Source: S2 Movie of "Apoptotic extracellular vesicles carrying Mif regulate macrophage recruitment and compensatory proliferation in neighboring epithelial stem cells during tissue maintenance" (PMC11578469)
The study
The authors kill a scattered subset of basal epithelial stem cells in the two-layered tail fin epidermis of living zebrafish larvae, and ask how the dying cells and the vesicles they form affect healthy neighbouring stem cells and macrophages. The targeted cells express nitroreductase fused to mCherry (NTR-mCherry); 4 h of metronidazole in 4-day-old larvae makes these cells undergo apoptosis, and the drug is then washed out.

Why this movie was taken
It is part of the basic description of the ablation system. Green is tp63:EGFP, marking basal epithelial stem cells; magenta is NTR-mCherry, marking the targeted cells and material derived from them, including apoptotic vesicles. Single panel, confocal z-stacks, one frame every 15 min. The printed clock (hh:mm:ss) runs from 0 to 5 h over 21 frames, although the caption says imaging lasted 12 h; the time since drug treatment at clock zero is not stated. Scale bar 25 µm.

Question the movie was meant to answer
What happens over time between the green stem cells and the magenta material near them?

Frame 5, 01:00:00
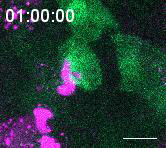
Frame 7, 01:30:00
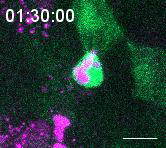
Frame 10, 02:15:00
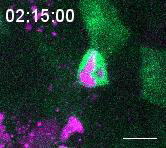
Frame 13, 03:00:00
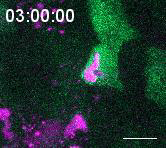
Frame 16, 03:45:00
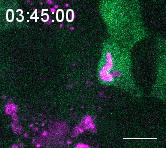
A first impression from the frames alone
A spread stem cell appears to take in a corpse-sized mass, not just small vesicles. Seen: the mass is about 22-27 µm long, against a compact cell of about 24 by 28 µm. It is mostly outside at 01:15, inside the outline by 01:30, and carried until 05:00 with EGFP around it. Known: earlier work in this fin assigned small apoptotic vesicles to basal stem cells and larger corpses to macrophages. Inference: the size limit for stem cell uptake may be higher than that division of labour implies, so one epithelial cell can hold cargo comparable to its own compact footprint. The projected view cannot exclude stacking above or below the cell.

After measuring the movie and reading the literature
Fin stem cell appears to swallow corpse-sized mass
In one event in a living zebrafish tail fin, a healthy skin stem cell contracts, appears to take in a mass of dead-cell material covering about half of its compacted outline, then spreads out again; the paper already cites this movie as stem cells engulfing vesicles and whole corpses.

Limits first. This is one event in one projected movie. Side views, a membrane marker, a phagosome reporter and a macrophage reporter are the tests the claim needs, and none can be run here. Three later tests also failed to help: the engulfed and un-engulfed masses drift alike, the un-engulfed one fades faster, and green over the cargo is not clearly depleted in most of frames 11-20.

What is seen. A spread tp63:EGFP stem cell lies against an irregular NTR-mCherry mass for over an hour. Between 01:15 and 01:30 the cell contracts to about half its outlined area and brightens, while other green cells do not. In that interval the mass moves about 13 µm against the drift of a neighbouring green cell and another dead mass. Green closes around it: 42-67% of its rim before, 92-100% after, against 0-8% for one un-engulfed mass in 13 frames. In frames 7-10 the lower lobe is darker in green than its rim. The cell then respreads. Uptake is the best reading, about 75%; movement over or under the mass, or an unsealed cup, share most of the rest.

How big. By the printed bar the mass is about 27 x 13 µm and the compact cell 27 x 22 µm. In area the mass is about half the compact cell and about 15% of the respread one, so 'comparable to its footprint' is generous. The bar itself is doubtful: intact NTR cells in S1 and S3 are roughly 14 µm across, tp63 cells in S8A about 20 µm, but this cell exceeds 1,000 µm2. A 2-2.5-fold error is possible, not shown, and would leave an 11-14 µm remnant. Whether the mass is one corpse or clumped fragments cannot be told.

Is it new? No. The paper cites this movie for stem cells 'engulfing AEVs and apoptotic cell corpses', and S1A Fig shows two more cells 'engulfing apoptotic cells'. The nearest earlier paper, from 2019, gives averages: bodies of 2.27 µm, and macrophage-engulfed corpses of 8.63 µm. It states no upper limit for stem cells in the passages read, so a 'higher size limit' corrects a limit nobody stated there. Mouse hair-follicle cells hold 2-3 corpses each.

What remains. The S2 caption calls this cargo an esAEV, though it far exceeds the 2.4 µm average even after a 2.5-fold correction. The area ratio and the reversible contraction were not found in what I examined. What causes the contraction, and whether the cargo is digested, is untested.

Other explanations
1. Cell moves over or under the mass (stacking in projection), about 12%. For: no side view; green over the mass is not depleted in most of frames 11-20. Against: closed rim, displacement of the mass with the contraction, dark core in frames 7-10.
2. Deep cup or wrap that never seals, about 10%. For: no membrane marker. Against: nothing decisive; rim stays 0.92-1.00 for 3.5 h.
3. Green cell is a macrophage, about 2%. Against: tp63:EGFP label, green sheet continuous with neighbours; S3 macrophages look thin and branched. No macrophage reporter in this field.
4. Display artefact, about 1%. For: saturation. Against: un-engulfed mass shows no rim under the same display.
Cargo identity, independent of the above: several clumped fragments rather than one corpse, about 40%. For: lobed, long shape. Against: stays one connected object through frame 21.

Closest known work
Nearest: PMC11578469 (opened), same movie, states AEV and corpse uptake by stem cells; lacks cargo-size measurement. Left as new: only the cargo/cell area ratio and the transient contraction, in one event.
PMC10312732 (opened, preprint): same sentence and movie.
PMC6400930 (opened, Brock 2019): same system; apoptotic bodies average 2.27 µm, stem cells engulf bodies, macrophages take corpses averaging 8.63 µm; no stem-cell upper limit in the passages read.
PMC11390485 (opened in part): mouse hair-follicle cells of the stem-cell region hold on average 2-3 corpses each; different tissue.
PMC13522565 (opened in part): zebrafish embryonic epithelium engulfs apoptotic cells, phagosome diameters measured; earlier stage.
PMC5712531 (abstract only): non-professional efferocytosis in the fly ovary.
Hoijman 2021 and Mesa 2015 seen only as references, not opened.

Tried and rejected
Carriage with the cell: rejected as evidence, the un-engulfed mass moves alike. Fading as digestion: rejected, the un-engulfed mass fades faster. Lasting green hole: rejected outside frames 7-10, 12 and 21 (all). Watershed outlines had slop, so the compact cell was remeasured. Threshold 90 failed in frames 1 and 3. A check failed on a script error and was rerun as a check. S1 and S3 cannot test repetition. Searches for a published size limit found none directly comparable.

